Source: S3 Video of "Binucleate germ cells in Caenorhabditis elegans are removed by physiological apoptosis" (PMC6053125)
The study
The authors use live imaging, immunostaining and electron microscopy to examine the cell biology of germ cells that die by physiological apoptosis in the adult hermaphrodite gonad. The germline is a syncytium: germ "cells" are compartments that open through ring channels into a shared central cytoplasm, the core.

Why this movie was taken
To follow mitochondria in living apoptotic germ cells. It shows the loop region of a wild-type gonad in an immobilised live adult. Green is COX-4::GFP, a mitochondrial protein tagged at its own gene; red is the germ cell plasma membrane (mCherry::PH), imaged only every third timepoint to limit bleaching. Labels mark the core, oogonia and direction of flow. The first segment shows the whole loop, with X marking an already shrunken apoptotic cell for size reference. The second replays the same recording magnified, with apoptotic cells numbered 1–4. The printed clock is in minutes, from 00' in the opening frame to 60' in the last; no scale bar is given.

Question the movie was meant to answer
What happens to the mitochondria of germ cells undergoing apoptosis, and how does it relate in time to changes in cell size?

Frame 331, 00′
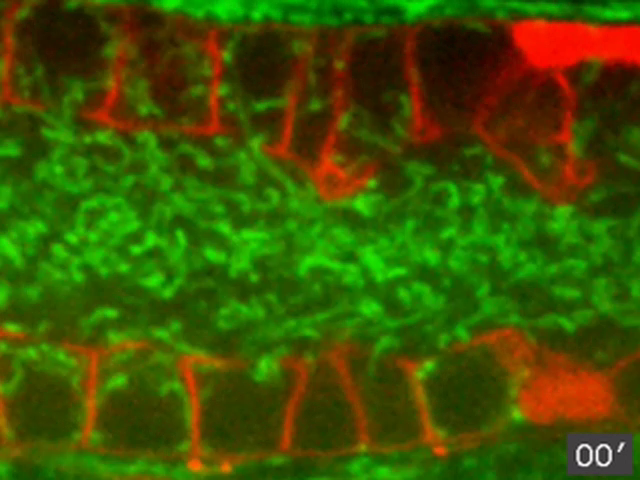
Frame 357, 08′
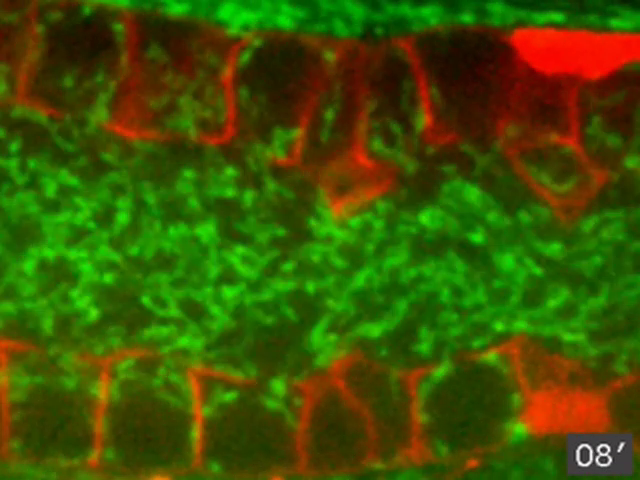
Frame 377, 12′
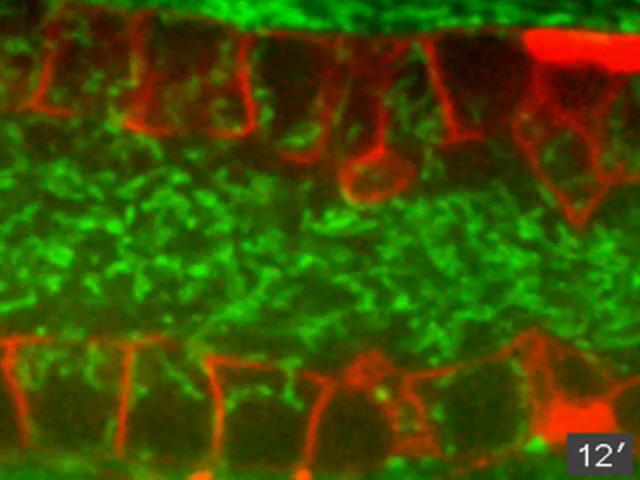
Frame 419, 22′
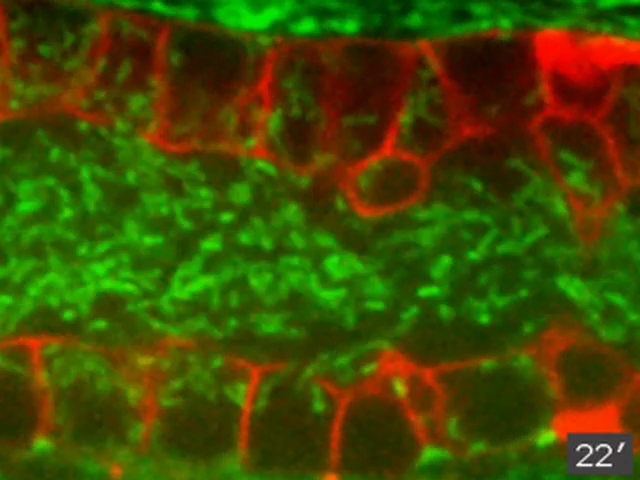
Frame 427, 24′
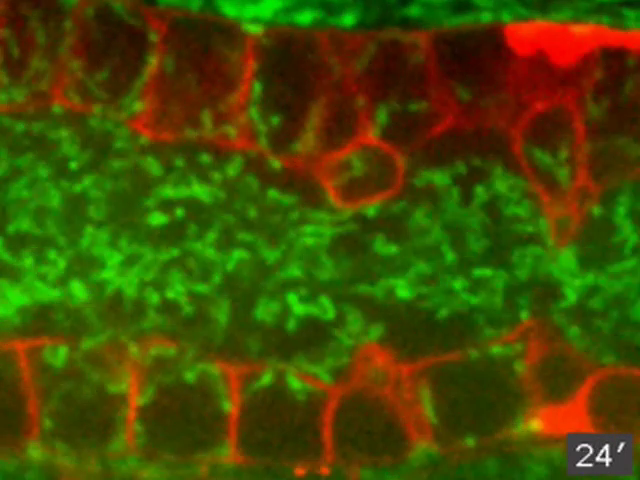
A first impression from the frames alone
Emptied germ cells stay free of mitochondria while their mouths still look open to a crowded core. Seen: cell 3 stays nearly clear for about 20 min with a wide core-facing gap. Cell 4 stays clear at 44′ with a small gap and core mitochondria touching its lip. Neighbouring cells with similar openings keep mitochondria. Inference: emptying may come with a one-way state, such as polarised microtubule transport, a cortical or ring-channel filter, or net outflow, rather than simple loss through an opening. The later core stall with cells 1 and 4 still clear is weaker evidence, because both looked sealed by then.

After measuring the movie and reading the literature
Emptied dying germ cells do not stay mitochondria-free
Dying worm germ cells do empty while still open to the shared cytoplasm, but in both cells examined mitochondria are seen inside again before the mouth closes, and in one a strand from the core appears to reach back in, so the movie does not support a one-way gate.

A germ cell in the worm gonad opens through a ring channel into a core full of mitochondria. The first reader saw that two dying cells, once emptied, stayed free of mitochondria while apparently open, and suggested a one-way state.

The test the idea needs, whether emptied cells really refuse mitochondria in three dimensions and more than healthy cells do, cannot be run on a single-plane movie. What can be tested went against it: in 2 of 2 cells, mitochondria are inside again after first clearing and before closure.

Cell 4 is clearest. At frames 463-464 its upper part is empty and its mouth open. Over the next four frames a strand continuous with the core extends through the mouth, with bright pixels inside rising from 0 to 186. A fragment stays inside for about three minutes, occupies the pore, and is outside by frame 489 as the gap narrows. Neighbouring structures keep a correlation of 0.92-0.96, so this is not a focus jump. By 44' the mouth is sealed or nearly so.

Cell 3 does have a wide in-plane gap for about 20 minutes and loses most of its mitochondrial signal, which bleaching does not explain. But individual mitochondria are seen inside at 339-365, 371-391 and 399-420, and a strand crosses the mouth at 411-414. For much of that time the space just outside the mouth is poor in mitochondria, though less clearly after frame 379.

A caution cuts both ways. At about 486-504 a mitochondrion appears inside cell 3 after sealing. It must have come from another plane, so an empty plane is not an empty cell, and cell 4's apparent re-entry could be a resident drifting into view. Either way, 'stays free' fails.

The healthy comparison is weak: one open neighbour rearranges its mitochondria constantly and strands span its mouth, but direction and rate were not resolved.

The source paper already reports exit through an open channel before shrinkage, channels staying open for minutes, open emptied cells by electron microscopy, retained stragglers, radial microtubules and a need for kinesin and KLC-1. The klc-1 movie shows a cell that never empties, so it cannot test refilling. Later work adds bridge constriction and pressure-driven outflow.

Seen: clearing, open gaps, reappearance. Inferred: outward transport with imperfect, sometimes reversed movement until closure (about 80%). Untested: any bias at the mouth. A strict gate is unlikely.

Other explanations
1. Strict one-way state or filter: about 5%. For: net emptying and no lasting refill. Against: apparent inward strand in cell 4 and mitochondria in both mouths.
2. Biased but leaky outward transport: compatible with the main account and with the authors' kinesin model; cannot be separated here.
3. All reappearances are residents from other planes, not entry: about 40% for cell 4, more likely than not for cell 3. For: sealed cell 3 gains a visible mitochondrion. Against for cell 4: strand continuous with the core, progressive, no focus jump. Either way 'stays free' fails.
4. Mouths sealed outside the plane: possible contributor for cell 3, about 15%. Against: a strand crosses at 411-414.
5. Bleaching or defocus: under 3% for the initial clearing; core green fell only 134 to 98.

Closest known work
PMC6053125 (source, opened): same empty-while-open state, straggling mitochondria and kinesin-dependent exit; differs in not discussing movement back in. What is left as new is only one possible brief re-entry (1 of 2 cells, direction unproven).
PMC11376560 (opened, passages): mitochondrial loss and shrinkage simultaneous, bridges constrict; re-entry not raised in the passages read.
PMC8548275 (opened, passages): pressure-driven bridge flow, shrinking cells lose material; no mitochondrial passage returned.
PMC6224597, PMC6056237 (abstracts only): corset contractility and bridge closure, no organelle gate.

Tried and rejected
My first draft read cell 4's last mitochondrion as a simple late exit; every-frame viewing showed the cell empty at 463-464 and a strand extending in afterwards, so that was dropped. I also dropped the statement that no entry is seen in the healthy neighbour: strands cross its mouth and direction is unclear. Bleaching rejected. Fixed tracked boxes drifted; gap landmarks were set by hand and snapped to membrane. Red thresholds cannot prove closure. Blobs found after 483 in cell 3 are real, not detector error; bins at 427-434 remain unreliable. Nucleus filling most of the cell was judged by eye, not measured.

